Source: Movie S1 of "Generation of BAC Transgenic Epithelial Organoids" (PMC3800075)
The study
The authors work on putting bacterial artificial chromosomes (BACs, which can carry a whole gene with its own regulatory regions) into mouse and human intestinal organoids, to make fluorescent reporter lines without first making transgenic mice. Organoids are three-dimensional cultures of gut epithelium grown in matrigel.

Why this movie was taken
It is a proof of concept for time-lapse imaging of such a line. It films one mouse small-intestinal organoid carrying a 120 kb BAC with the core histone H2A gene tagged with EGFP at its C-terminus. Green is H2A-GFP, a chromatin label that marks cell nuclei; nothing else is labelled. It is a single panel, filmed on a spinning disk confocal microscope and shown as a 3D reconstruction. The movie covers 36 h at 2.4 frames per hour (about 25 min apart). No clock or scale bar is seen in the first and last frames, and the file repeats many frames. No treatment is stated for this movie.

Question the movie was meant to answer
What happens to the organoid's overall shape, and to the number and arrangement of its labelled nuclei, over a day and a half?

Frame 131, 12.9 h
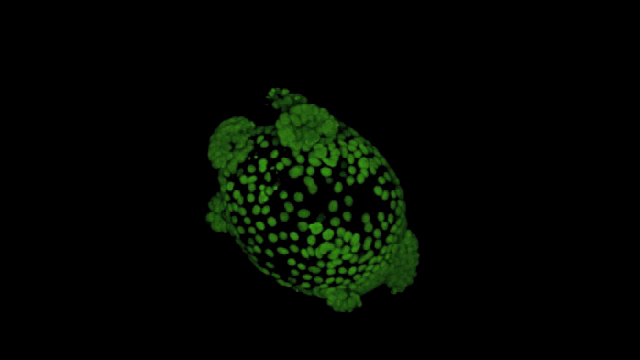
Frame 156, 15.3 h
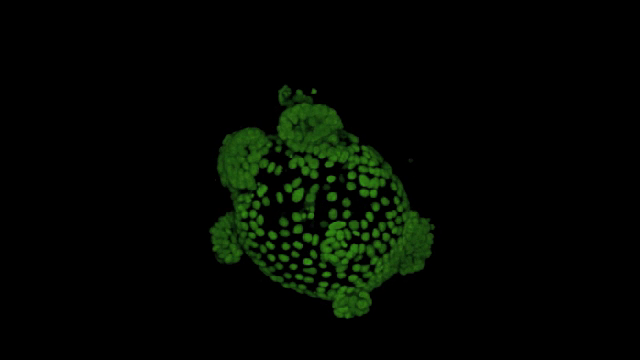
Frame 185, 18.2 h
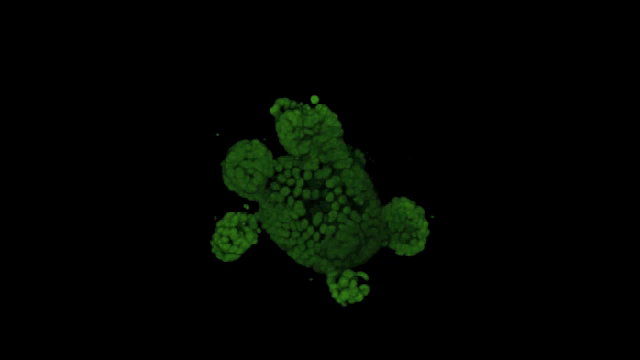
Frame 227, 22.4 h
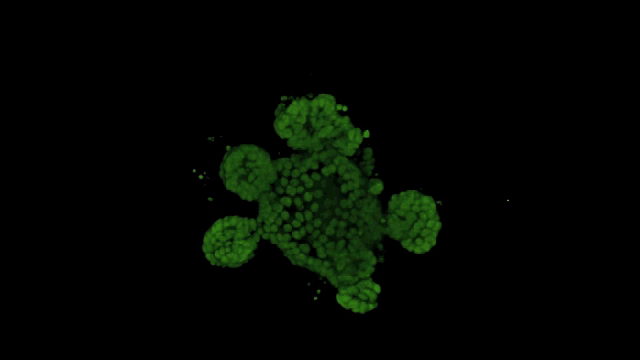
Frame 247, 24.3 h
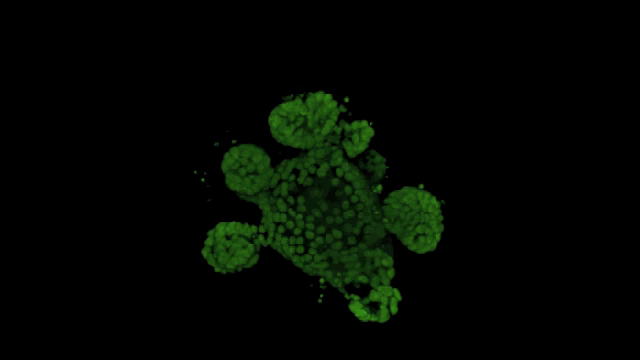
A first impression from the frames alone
The cyst collapses quickly after a slow start while every bud keeps its shape. Seen: the cyst narrows slowly from about 16 h, then by its largest step between 17.7 and 18.2 h, and ends nearly a third narrower. Wall nuclei draw together, while the buds keep much of their size and stand on sharper necks. Known: enterocyte fluid uptake and lumen shrinkage help crypts fold in other intestinal organoids, and budded crypts resist later volume changes. Inference: the slow-then-fast course suggests two phases, perhaps absorption or contraction followed by a leak, rather than steady uptake. Here the buds were rounded before the collapse, so deflation may sharpen and lock crypt shape rather than start it.

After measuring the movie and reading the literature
Gut organoid's hollow centre deflates; buds keep size
A mouse mini-gut swells for about 14 hours, then its hollow centre loses about a third of its width in roughly 3 hours while the four buds that could be measured keep nearly the same size; a second of the three filmed mini-guts also deflates, but why they do so was not tested.

The cause of the deflation was not tested: there is no 3D volume, barrier dye or inhibitor. The one indirect check, luminal red in a single S3 organoid, is equivocal.

What is seen is real. The S1 organoid inflates as a thin-walled cyst for about 14 h, holds near 168 px width until 15.4 h, then falls to 117 px by 18.3 h, a 31% loss. Inscribed radius, silhouette and solidity agree. Time points are each repeated about four times, but nothing is spliced at the event.

The 'largest step' is over-read. Losses grow smoothly: 3, 4.5, 5, 7, 9, 11, 11.5 px. A sphere losing volume steadily narrows ever faster, and cubed width accelerates at most twofold, so S1 alone does not call for two phases.

'Every bud keeps its shape' is narrowed. Four of five buds could be measured; three grew slightly and one shrank 8% while the cyst lost over a quarter of its radius. Only two of five seams narrowed; two did not change and one widened, though these lines are crude. Several buds look rounded before most of the narrowing, by eye only, so 'sharpen and lock' is untested. Nuclei drawing together has only weak numerical support.

Two of three filmed organoids deflate. S3 goes from 149 to 110 px over nine hours, with real acceleration. S2 begins with almost no lumen and tells us nothing.

For water absorption, mean luminal red in S3 rises from 6.4 to 11.7 as the cyst shrinks and the medium outside does not brighten. Against it, total red falls by 13-30% in the fast phase, one rise comes without shrinkage, red continues to rise after shrinkage stops, and loose particles appear around S1 late in the collapse. An earlier particle count that seemed to oppose a leak is withdrawn, because it included wall nuclei. I put water loss at about 50% and leak at 30%.

The source paper shows before-and-after snapshots in Figure 3A and 3C; in the passages found it does not mention deflation. The nearest paper opened, PMC11999871, already reports 20-80% lumen loss during normal budding and budded crypts robust to volume change. A 2021 paper on inflation-collapse dynamics could not be read. What is left is a by-eye ordering in one organoid, so I score this low.

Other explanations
1. Leak or small rupture (about 30%). For: loose bright particles become visible outside the S1 organoid from about 17.5-18.8 h on, total red falls in the S3 fast phase, and S3 accelerates. Against: S1 is a smooth 3 h ramp, no red rise outside S3.
2. Absorption then leak, the first reader's two phases (inside rival 1, about 10%). S1 has no break in rate; S3's acceleration is compatible. Not excluded.
3. Active wall contraction as driver (about 15%). For: thicker wall in S3. Against: passive recoil looks the same; no myosin label.
4. Rotation, flattening or rendering (<5%). Against: silhouette and width both fall, measured buds do not shrink in proportion, and S3 shows it without 3D rendering. Depth is not available.
5. Imaging damage (<10%). Against: buds grow on for 18 h. No unimaged control.

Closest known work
Nearest opened: PMC11999871 (Xue et al., Nat Phys 2025; passages read). Same: 20-80% lumen volume fall in normal bulged-to-budded development; budded crypts hold shape under later volume change; deflation speeds budding but, in earlier modelling, is not strictly necessary. Differs: it finds volume reduction at the onset experimentally required for budding. Left as new: only that, by eye, several buds look round before most of the deflation, plus the time course.
PMC8419000 (Tallapragada 2021, inflation-collapse dynamics in intestinal organoids): not openable, known only by title and citation; the likeliest direct precedent and could remove even that.
PMC7611697 (Nat Cell Biol 2021): not openable; the first reader's fluid-uptake claim was not verified.
PMC12164025 (opened): commentary, snap-through in 20-30 min; here 3-9 h.
PMC12807866 (opened): pancreatic organoids, raised permeability collapses lumina; other tissue, imposed leak.

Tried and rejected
- Detached-object count in S1 withdrawn as evidence: it also counts isolated wall nuclei, so its fall during collapse does not argue against debris. External particles were not separately counted.
- Two-phase reading of S1: step sizes grow smoothly.
- Nuclear affine tracking: poor correlation and control drift; an earlier version gave no output.
- Watershed bud areas: unstable before about 17.5 h.
- Opening-based central area: includes buds later.
- S3 threshold outline: jumps at frames 33-34; replaced by a rim radius, whose NE points catch a small bud after frame 43.
- S2 as negative control: starts almost without lumen.

